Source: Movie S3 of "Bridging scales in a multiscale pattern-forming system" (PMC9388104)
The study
The authors combine simulations, theory and a cell-free experiment to study how the E. coli proteins MinD and MinE organise on a membrane when the height of the liquid above it varies gradually in space.

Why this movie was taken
It is the experimental counterpart of the wedge simulations. There are no cells. Purified MinD and MinE (1 µM each, a fraction dye-labelled) were injected with ATP and an ATP regeneration system into a glass chamber whose bottom and top are both coated with a lipid bilayer. Chamber height rises along its length from about 2 to 50 µm. The view is the bottom membrane, as one long strip stitched from adjacent fields, so tile edges are visible. Green is MinD (Cy3), red is MinE (Cy5), merged; images were background- and illumination-corrected. Fields were imaged every 30 or 60 s with a 20× objective. The clock runs from 00:00 to 19:00, probably min:s (units not printed). Scale bar 200 µm. Which end is shallow is not labelled.

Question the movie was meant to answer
How are MinD and MinE distributed on the membrane along the wedge, and how does this change over time?

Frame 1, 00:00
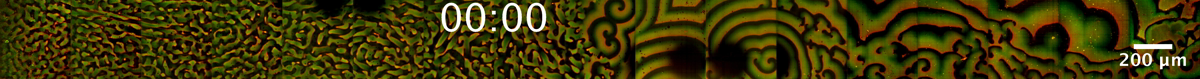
This is a reconstituted Min system: two purified *E. coli* proteins, ATP and lipid bilayers, with no cells. MinD-ATP binds the membrane and recruits more MinD, and also MinE. MinE then triggers MinD's ATPase, releasing MinD into solution, where it swaps ADP for ATP before rebinding. The liquid height sets how much protein each membrane patch can draw on and how strongly the facing bilayers communicate, so the wedge tests whether one protein mixture organises differently along its length.

The proteins are already patterned when the clock starts, and differently by region. Over roughly half the strip they form a fine, disordered labyrinth of short patches; beyond it lie broad concentric and spiral-like bands, then wide, irregular, partly broken bands. From work in flat chambers, the fine end is probably shallow and the broad bands deeper.

In the close-up, each band grades from a diffuse MinD-rich flank through overlapping MinD and MinE to a sharp MinE-enriched rim, next to protein-poor membrane. This order fits a wave in which MinD advances and MinE strips the rear, predicting outward travel from the arc centres, though one frame cannot show motion. Breaks at tile seams are not biological boundaries.

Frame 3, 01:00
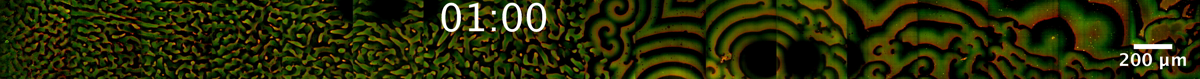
MinD and MinE are most clearly rearranged in the concentric bands, where recruitment and release have carried the pattern about a quarter of a band spacing in one minute. The MinE-rich rims sit roughly 20–25 µm farther from the arc centres, while the spacing stays near 80 µm, and MinD still lies on the outer flank with the MinE rim behind it, favouring outward travel. That gives roughly 0.35 µm/s and a period near four minutes, provided no band was skipped between images.

The dark area among these bands has shifted, exposing patterned membrane, so it was probably an obstruction to imaging rather than a protein-free zone. There, bands end beside a bright clump, possibly aggregated protein or lipid, near a small spiral.

The labyrinth keeps its fine scale, and the broadest bands largely keep their layout. The regional contrast therefore persists while proteins redistribute locally.

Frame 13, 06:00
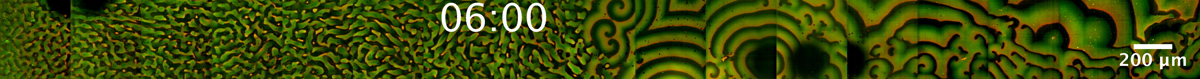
In the broadest-patterned region, MinD and MinE run through a complete membrane cycle. MinE enriches at the centre of a protein-covered patch at 01:00, a hole about 45 µm wide opens there by 02:00, and its MinE-rimmed edge spreads outward to join the neighbouring protein-poor band by 03:00. MinD reappears faintly in the cleared centre by 04:00 and forms a broad disc by 06:00. MinE therefore precedes detachment and MinD leads rebinding; the empty phase probably reflects MinE leaving and MinD-ATP returning from the bulk.

The edge moves at roughly 0.4 µm/s. A second centre, on a bright speck, repeats this sequence about a minute later. By 06:00 both sites are back near their 00:00 state, suggesting a local period of about six minutes. The speck may be a pacemaker. The "kept layout" noted earlier thus concealed continual turnover, and outward travel is now directly supported here.

The labyrinth also turns over: within three to four minutes its MinD-rich patches and protein-poor gaps largely swap places, at unchanged grain size. A mobile dark object, probably a bubble, crosses it and leaves patterned membrane behind.

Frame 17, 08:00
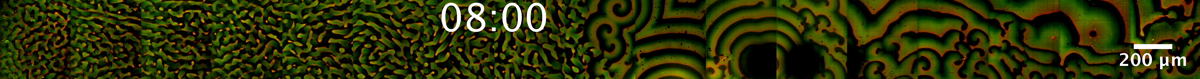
MinD and MinE oscillate in the labyrinth instead of travelling across it. Individual MinD-rich patches stay recognisable for only a minute or two, while MinE-enriched tips retreat, some by roughly 10–20 µm, and MinD fills neighbouring gaps. After three to four minutes patches and gaps have largely swapped places, and by 08:00 the far end has nearly regained its 00:00 pattern; next to the spirals the pattern recurs after about six minutes. This is a standing-wave-like cycle, in which MinE probably strips one patch while the released MinD recharges and rebinds beside it. In flat chambers only 2–6 µm high, similar incoherent fronts keep shifting dense regions, driven by lateral redistribution because the thin bulk mixes vertically (PMC8175580). That supports the labyrinth being the shallow end, although height is not marked here.

In the broadest region, the disc that MinD rebuilt by 06:00 becomes richer in MinE, and a MinE-rimmed hole opens at its centre by 08:00. The previous emptying was near 02:00, so the local cycle takes about six minutes.

The labyrinth's darker gaps at 08:00 appear abruptly alongside darkening elsewhere, so this dimming reflects intensity correction more than protein binding.

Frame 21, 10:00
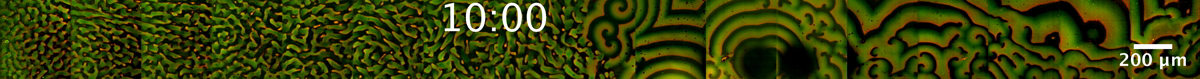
In the broadest region, MinD and MinE begin another emptying-and-refilling cycle. MinE stimulates MinD release at the first centre, and the MinE-rimmed hole widens from about 35 to 85 µm by 09:00, its edge moving at roughly 0.4 µm/s. There it meets the neighbouring protein-poor band, and the two MinE edges strip the membrane between them, leaving a shrinking MinE-rich remnant. With no MinD ahead to release, these edges disappear where they meet, as colliding excitable waves do. By 10:00 faint MinD has returned at the centre without obvious MinE, probably recharged with ATP in the bulk.

The centre at the bright speck empties by 09:00, only about a minute later; lags and periods are good to roughly a minute. The speck stays bright while the membrane around it clears, so it is probably an aggregate that does not exchange normally, and repeated emptying there strengthens the pacemaker idea.

The labyrinth keeps its fine scale. It brightens together with the obstructed area, supporting an intensity-correction effect.

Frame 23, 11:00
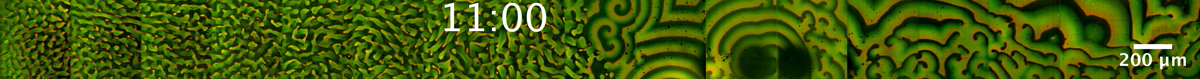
In the broadest-patterned region, MinD is recolonising the membrane that MinE has just cleared. The faint MinD disc at the first centre grows from about 55 to 95 µm across in one minute, its edge moving outward at roughly 0.3 µm/s. Ahead of it, the MinE-rich rim keeps eating into the remaining protein-covered patch at a similar pace, so the protein-poor gap between them stays about 40 µm wide. At this speed, a membrane patch stays empty for about two minutes, probably while residual MinE leaves and recharged MinD-ATP builds up enough to recruit more.

The disc shows little MinE enrichment yet, and it nearly joins the MinD flank of the neighbouring band. MinD fronts therefore merge where they meet, whereas meeting MinE rims vanish. Around the bright speck, MinD reappears faintly, again about a minute behind the first centre.

The labyrinth stays fine-grained. Even the protein-poor gaps brighten, so the general rise in MinD signal is mostly intensity correction rather than extra binding.

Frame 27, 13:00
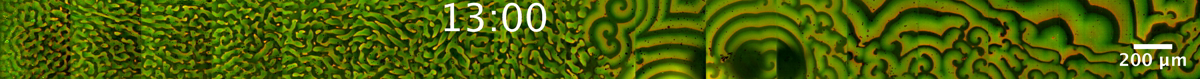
In the broadest region, the MinD reoccupying cleared membrane joins the existing band and starts to acquire MinE. The first centre's disc merges with the neighbouring band's MinD flank by 12:00, confirming that MinD fronts fuse where they meet. By 13:00 that membrane is more MinE-enriched but has no hole yet. MinE recruitment therefore lags MinD by minutes; a six-minute cycle predicts the next hole near 14:00.

The speck's centre follows a minute later. Its MinD disc reaches about 95 µm by 12:00, as the first centre's did at 11:00, then joins the MinD below it. The MinE rim ahead advances at about 0.4 µm/s, leaving a persistent protein-poor gap of roughly 35–40 µm, so release and rebinding travel together.

Below, clearing from two sides narrows a protein band to a MinE-rich neck by 13:00. MinE has probably accumulated there as the remaining MinD is stripped.

The labyrinth stays fine-grained, so the regional contrast holds.

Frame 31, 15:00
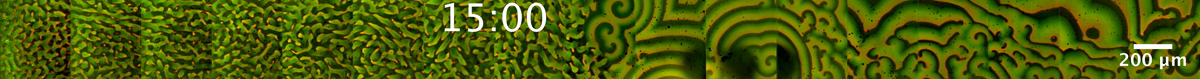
The membrane at the first centre enters another clearing phase on schedule. MinE concentrates there by 14:00 as a hole about 15–20 µm wide opens, and by 15:00 it is about 70 µm across, its edge moving at roughly 0.4 µm/s. Openings near 02:00, 08:00 and 14:00 now support a local period of about six minutes. The bright speck's centre again follows about a minute later, with a hole of roughly 35 µm at 15:00. The speck stays bright beside it, so the lag is reproducible; each site probably keeps its own phase because MinE must build up locally before release becomes self-reinforcing.

Just below, MinE-driven release consumes the neck seen at 13:00. Its tip retracts about 40 µm by 14:00, then more slowly, and its flanking gaps join. By 15:00 MinD spreads into this cleared membrane from both sides.

The expanding hole now approaches the older clearing front, leaving a narrow MinE-rich strip. The labyrinth keeps its fine scale.

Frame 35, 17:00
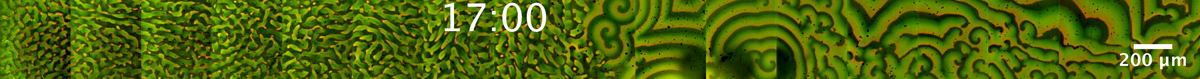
MinD and MinE complete another clearing stroke and start refilling. By 16:00 the two MinE edges flanking the narrow strip have met and disappeared, because they ran out of MinD to release. The joined protein-poor area keeps a cusp where they met, and its far edge continues outward at roughly 0.4 µm/s. MinD has already returned at the first centre as a faint disc about 40 µm wide, reaching about 90 µm by 17:00 with little MinE enrichment. It begins to join the MinD flank of the neighbouring band.

These stages match 10:00 and 11:00, so the six-minute cycle repeats in both timing and geometry. That suggests local protein supply and membrane state have changed little between cycles.

At the bright speck, the clearing opens into the gap below by 16:00, and faint MinD returns around it by 17:00, again about a minute late. The labyrinth remains fine-grained while individual patches remodel.

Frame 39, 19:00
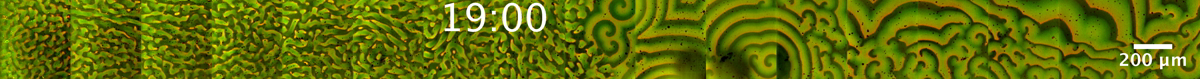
MinD finishes reoccupying the cleared membrane in the broadest region, and MinE follows. The first centre's disc merges with the surrounding MinD by 18:00 and is more MinE-enriched at 19:00 without a hole, matching 12:00–13:00. A six-minute cycle would put the next hole near 20:00. MinD around the speck joins the MinD below by 18:00, while the MinE rim ahead advances at about 0.4 µm/s.

Farther below, MinE closing from both sides pinches a protein band to a tip by 18:00. The tip retracts about 30–40 µm by 19:00, and the gaps join.

The narrow clearing front nearby moves at only 0.1–0.2 µm/s, with MinD close behind it, probably because its membrane or bulk supply has recovered less. A dark membrane defect pins part of this clearing, which detaches as a small MinE-rimmed hook that MinD begins refilling.

The labyrinth stays fine-grained but keeps cycling: its far end at 19:00 resembles 11:00 and is partly the reverse of 15:00. Standing-wave-like oscillation and travelling waves therefore coexist along the wedge, with different local periods.

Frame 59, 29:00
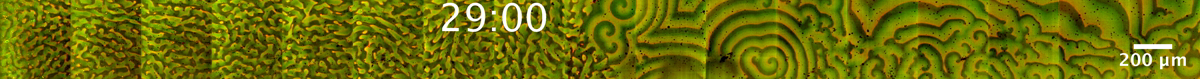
MinD and MinE continue cycling in the broadest region, but more slowly. At 20:00 the first centre is still MinE-rich and covered; a hole roughly 35–40 µm wide is open by 21:00 and about 80 µm wide by 22:00, when it meets the neighbouring gap at a cusp. MinD returns from 23:00, MinE follows by 27:00, and the next hole is open at 28:00. Successive openings are now about seven minutes apart instead of six, perhaps because active protein or ATP is slowly declining, though the sampling is one minute.

The speck's site also loses its reproducible one-minute lag. Its hole opens in the same image as the first centre's at 21:00, and at 27:00–28:00 a clearing front from the neighbouring band sweeps over it instead of a separate hole opening there. Incoming waves are therefore probably overriding this slower centre, which weakens the idea that the speck is an independent pacemaker. The MinE-rimmed hook re-forms at the same dark defect at 25:00, supporting pinning.

The labyrinth's patches alternate at fine scale, and its border with the spirals holds, consistent with height selecting the pattern type.

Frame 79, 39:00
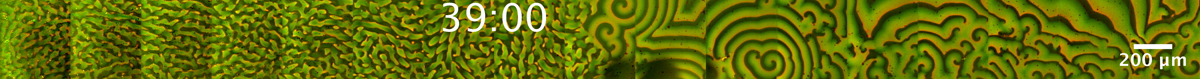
MinD and MinE keep driving travelling bands beside the large spiral 39 minutes in, so the ATP regeneration system is still supplying the cycle. MinD leads each band and the MinE rim trails it. The bands next to the spiral move away from the obstructed edge while the spiral's arms move outward, and both kink where they meet, as expected for waves that cannot cross freshly cleared membrane. The bands now advance at about 0.26 µm/s, slower than the 0.35 µm/s at the start, but their spacing has shortened from about 80 to 60 µm, so the period stays near four minutes. The local clock has therefore changed less than the distance each wave covers per cycle. The spiral keeps its core, with arms roughly 50 µm apart, and they still end at the clump, which probably breaks the waves.

Between 38:00 and 39:00 the clump turns from dark to bright and many dark spots fade together, across separate fields, so such darkening of specks is probably an imaging effect rather than loss of material.

The labyrinth and its border with the spirals persist.

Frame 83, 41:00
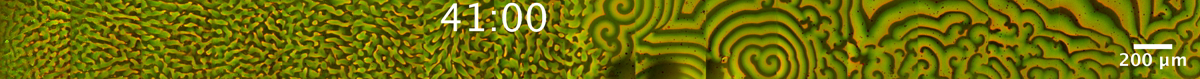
In the labyrinth, MinD and MinE alternate between neighbouring sites while the overall texture stays the same. At the far end, the pattern at 41:00 is largely the reverse of 37:00 and resembles that of 33:00, so each site still completes a cycle in about eight minutes. On the way, two small patches shrink to compact MinE-rich dots roughly 15–20 µm across by 40:00 and are nearly gone by 41:00. As a patch loses MinD, MinE probably concentrates on what remains and speeds its release, a small-scale version of the vanishing strips in the broad bands. Nearby, MinD spreads into a protein-poor hole and largely fills it. An elongated diagonal patch survives this two-minute step, which is only a quarter of the local cycle.

At the extreme edge the contrast is low and MinD cover looks almost continuous, but patches alternate there too, so the cover is not permanent. The abrupt dimming there at 40:00, shared by neighbouring fields, is intensity correction, not MinD release.

The spirals keep their cores and their border with the labyrinth, so ATP-driven cycling continues.

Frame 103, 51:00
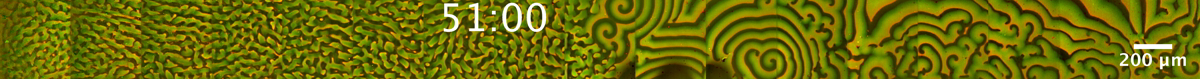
MinD and MinE repeat a phase-locked cycle where wave trains collide beyond the large spiral. The close-up at 41:00 nearly returns at 46:00 and 51:00, giving a local period of about five minutes, shorter than the 6–7 minutes at the first centre. This site has itself slowed, because its period was nearer 4.3 minutes during the first 20 minutes. Nearby centres probably entrain it, and a gradual change in active protein or ATP could also contribute.

In each cycle, MinE rims close from both sides on a V-shaped MinD-covered strip. Its blunt end at 44:00 becomes a tip about 80 µm back by 46:00, then retracts another 50 µm by 47:00. The tip can outrun either rim because it marks where two oblique fronts meet. A MinE-rimmed hook below curls and re-forms on the same rhythm.

A neighbouring hole breaks the pattern: it opens at 41:00 and 46:00 and widens, but MinD still covers the site at 51:00, so its phase has slipped.

Spots turning bright together after 47:00 look like an imaging change, since the waves continue undisturbed. The labyrinth–spiral border persists.

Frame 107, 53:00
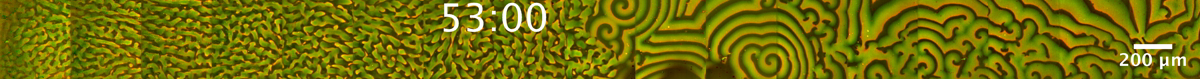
MinD and MinE repeat the collision beyond the large spiral, and both halves of the cycle are visible together. MinD fronts face each other across a V-shaped gap and fuse progressively from its base, while the MinE rims behind them advance at only about 0.2–0.3 µm/s. In the older MinD-covered strip between them, release pulls the tip back about 45 µm between 51:00 and 52:00, and it leaves the close-up by 53:00, again outrunning the rims as expected where oblique fronts meet.

Beside this, MinE-driven clearing widens a small hole at a speck and joins it to the incoming gap, cutting off a MinE-rich sliver about 50 µm long. The sliver is gone by 53:00, leaving a ragged clearing that MinD is starting to enter. An irregularity there probably seeds early release. The two clearing edges now squeeze the base of the fused band into a MinE-rich neck, which probably sets up the next retracting tip.

The labyrinth remains fine-grained, and its border with the spirals holds.

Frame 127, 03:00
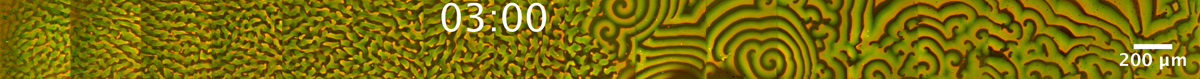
MinD and MinE still cycle on a five-minute beat after 63 minutes (the clock has passed the hour, confirming min:s). In the close-up beyond the large spiral, 53:00 nearly returns at 58:00 and 63:00, continuing the rhythm seen since 41:00. The regenerated ATP and active protein have therefore not run down enough to slow this site further over these twenty minutes.

The neck predicted in my last note does give way: by 54:00 MinE-driven release severs the base of the V-shaped band, and its blunt end becomes a tip about 70 µm farther back by 56:00. The same happens between 59:00 and 61:00, while MinD refills the gap behind.

The repeat is less exact near the specks. MinE strips a small remnant free at 54:00, but by 63:00 the trailing rim there is ragged and bulges toward the following MinD front, nearly closing a gap that was open at 58:00. A local membrane irregularity probably delays release there.

The MinE-tinted 56:00 image is an imaging change, since even protein-poor gaps shift. The labyrinth–spiral border persists.

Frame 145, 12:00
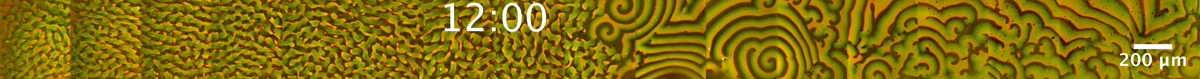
MinD and MinE hold their roughly five-minute beat at 72 minutes, and refilling here now appears to start from a particular site. In the collision zone beyond the large spiral, 69:00 closely resembles 64:00. MinE-driven release then opens a pocket beside the specks by 70:00 and frees the base of the V-shaped band, whose end retracts roughly 90–100 µm by 72:00.

MinD already occupies part of the notch cleared at 69:00 by 70:00, as a small island. By 72:00 the island is a ragged patch linking the opposing MinD fronts, as a similar patch did at 66:00–67:00. This membrane stays empty for less time than the two minutes I estimated at the first centre, probably because incomplete MinE-driven release leaves MinD to seed rebinding.

Below, MinE strips a finger-like remnant that MinD replaces by 69:00, and a similar neck forms by 72:00. The spirals and fine-grained labyrinth keep their shared border.

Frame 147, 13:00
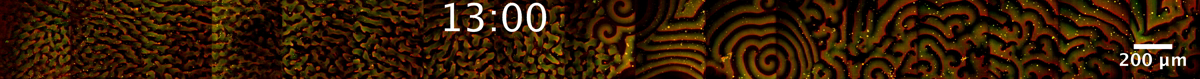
MinD and MinE keep advancing at the far end of the broad-band region. MinE-driven release trims the corner of an angular protein-covered patch back about 20 µm by 13:00, while its long oblique rim retreats about 15–20 µm, or roughly 0.3 µm/s over the minute. No pattern moves by 12:30, so that time point probably repeats an image and the step cannot be timed more finely.

Beside this corner, MinD bridges the protein-poor gap around the end of a narrow strip, joining it to the band below and splitting the gap in two. The facing MinD-rich edges fuse here, as at the first centre. Farther along, a small clearing roughly doubles to about 55–60 µm long with a MinE-rich rim, showing release spreading outward.

The abrupt darkening is not mass detachment: specks brighten simultaneously in many fields while band shapes survive, so it is probably an intensity-correction change. The labyrinth–spiral border persists.

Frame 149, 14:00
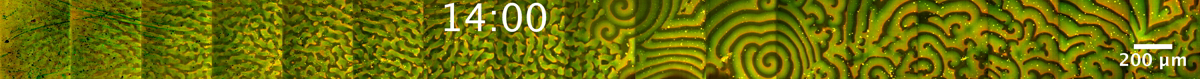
MinD and MinE keep their regional organisation at 74 minutes, and the apparent surge of MinD along the whole strip is not a burst of binding. Protein-poor gaps brighten along with the bands, so it is mostly an intensity-correction change. The 13:30 image again repeats 13:00, so only the one-minute step is informative.

In the labyrinth, several MinE-capped patches and a curved strip remain recognisable, some shifted by no more than about 15 µm. That does not make them stationary, because one minute is only a sixth to an eighth of the local cycle. The middle of the labyrinth at 14:00 resembles its pattern seven minutes earlier, so MinD and MinE are still alternating between neighbouring sites there.

At the extreme end, patches that looked separate at 13:00 now seem almost continuous, and dark streaks and specks in fixed places overlie them. The protein pattern there is therefore probably masked by the correction, not lost. The large spiral keeps its core and spacing, and its border with the labyrinth holds.

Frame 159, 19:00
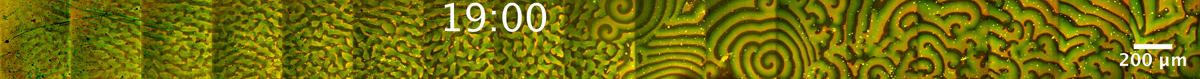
MinD and MinE complete another beat of about five minutes in the broad-band region, this time with curled wave ends around a bright aggregate. From 14:00, MinE-driven release swells a hook-shaped gap into a pocket roughly 100 µm long by 16:00, its edges moving at about 0.2–0.3 µm/s. It joins its neighbours' gaps and cuts off a MinE-rich remnant about 30 µm across at 17:00, gone by 18:00. Stripping from all sides again removes the last MinD that sustains these rims.

MinD refills the pocket from adjoining covered membrane, advancing from two sides and fusing by 19:00. The hooks then nearly regain their 14:00 shapes but are slightly smaller, so the period is probably just over five minutes. Their free ends re-form near the same places, like small spiral cores; curling around these ends, rather than the aggregate, could set this local rhythm.

Near its border with the spirals, the labyrinth's patches and gaps again swap over about three minutes; at the extreme end fixed imaging marks hide any such change. The border itself holds.

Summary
MinD-ATP binds the membrane, recruits more MinD and also MinE; MinE then triggers ATP hydrolysis and releases MinD, which recharges in the bulk. Regional organisation is established by 00:00 and lasts through 79 minutes (the final 19:00; the clock wraps past the hour). Each image is shown twice, so timing is good to a minute. In the labyrinth, patches and gaps swap places and return every 6–8 minutes, a standing-wave-like oscillation. Beyond a stable border, MinD leads and MinE trails in travelling bands and spirals, mostly at 0.2–0.4 µm/s. In the broadest region, MinE opened holes near 02:00, 08:00, 14:00, 21:00 and 28:00, and MinD refilled each. Meeting MinE rims vanished, whereas MinD fronts fused. Later collision zones and hooks repeated about every five minutes, so the ATP supply still sustained cycling. Over the hour, band spacing beside the large spiral shortened from about 80 to 50–60 µm, and wide bands gave way to denser, curled and broken ones. Strip-wide brightness changes were mostly imaging effects.

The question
MinD and MinE form a fine, oscillating labyrinth over about half the wedge, then travelling concentric or spiral bands, then broader irregular waves. MinD fills the leading flanks and patch interiors; MinE enriches trailing rims and patch tips. The local period falls from about 8 to 6 minutes along the labyrinth, returns to about 7 at its border, drops to 3.5–4 minutes in the first spirals, and rises again to about 7 minutes at the far end of the broad waves. The main border stays nearly fixed; the broad waves become finer and more curled by the end. The movie clearly answers how the proteins are distributed and change. It only partly answers how height controls this: the shallow end is unmarked, and my assigning it to the labyrinth rests on flat chambers, where 2–6 µm heights give standing-wave chaos and 57 µm gives travelling waves (PMC8175580). The top membrane is unseen. Corrected intensities do not measure bound protein.

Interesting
1. Periods in neighbouring wave regions converge on about five minutes: they lengthen from about 4.3 minutes beyond the large spiral, while around the first centre they first lengthen to about seven and later shorten to about 5.4. Faster spirals probably invade the slow centre; loss of active protein alone would not shorten its period. I am confident of the change, unsure of the cause. Tracking wave tips, with fresh ATP or protein added, would separate these.

2. Hooks and clearings recur near specks and a dark defect (19:00 and 25:00; 74–79 minutes). Membrane irregularities may pin or seed release, although a free wave end could set its own rhythm, and the speck's site was later overrun by outside waves. Recurrence is clear; cause is uncertain. Patterned defects and lipid-mobility measurements would test it.

3. Across the labyrinth–spiral border the period roughly halves, from about 7 to 3.5–3.8 minutes, within about 100–150 µm, although height varies gradually. This suggests a threshold between lateral, standing-wave redistribution and height-driven exchange with the bulk or the other membrane. The jump is well supported, the mechanism speculative. Imaging both membranes at measured heights, then repeating with a passivated top surface, would test coupling.

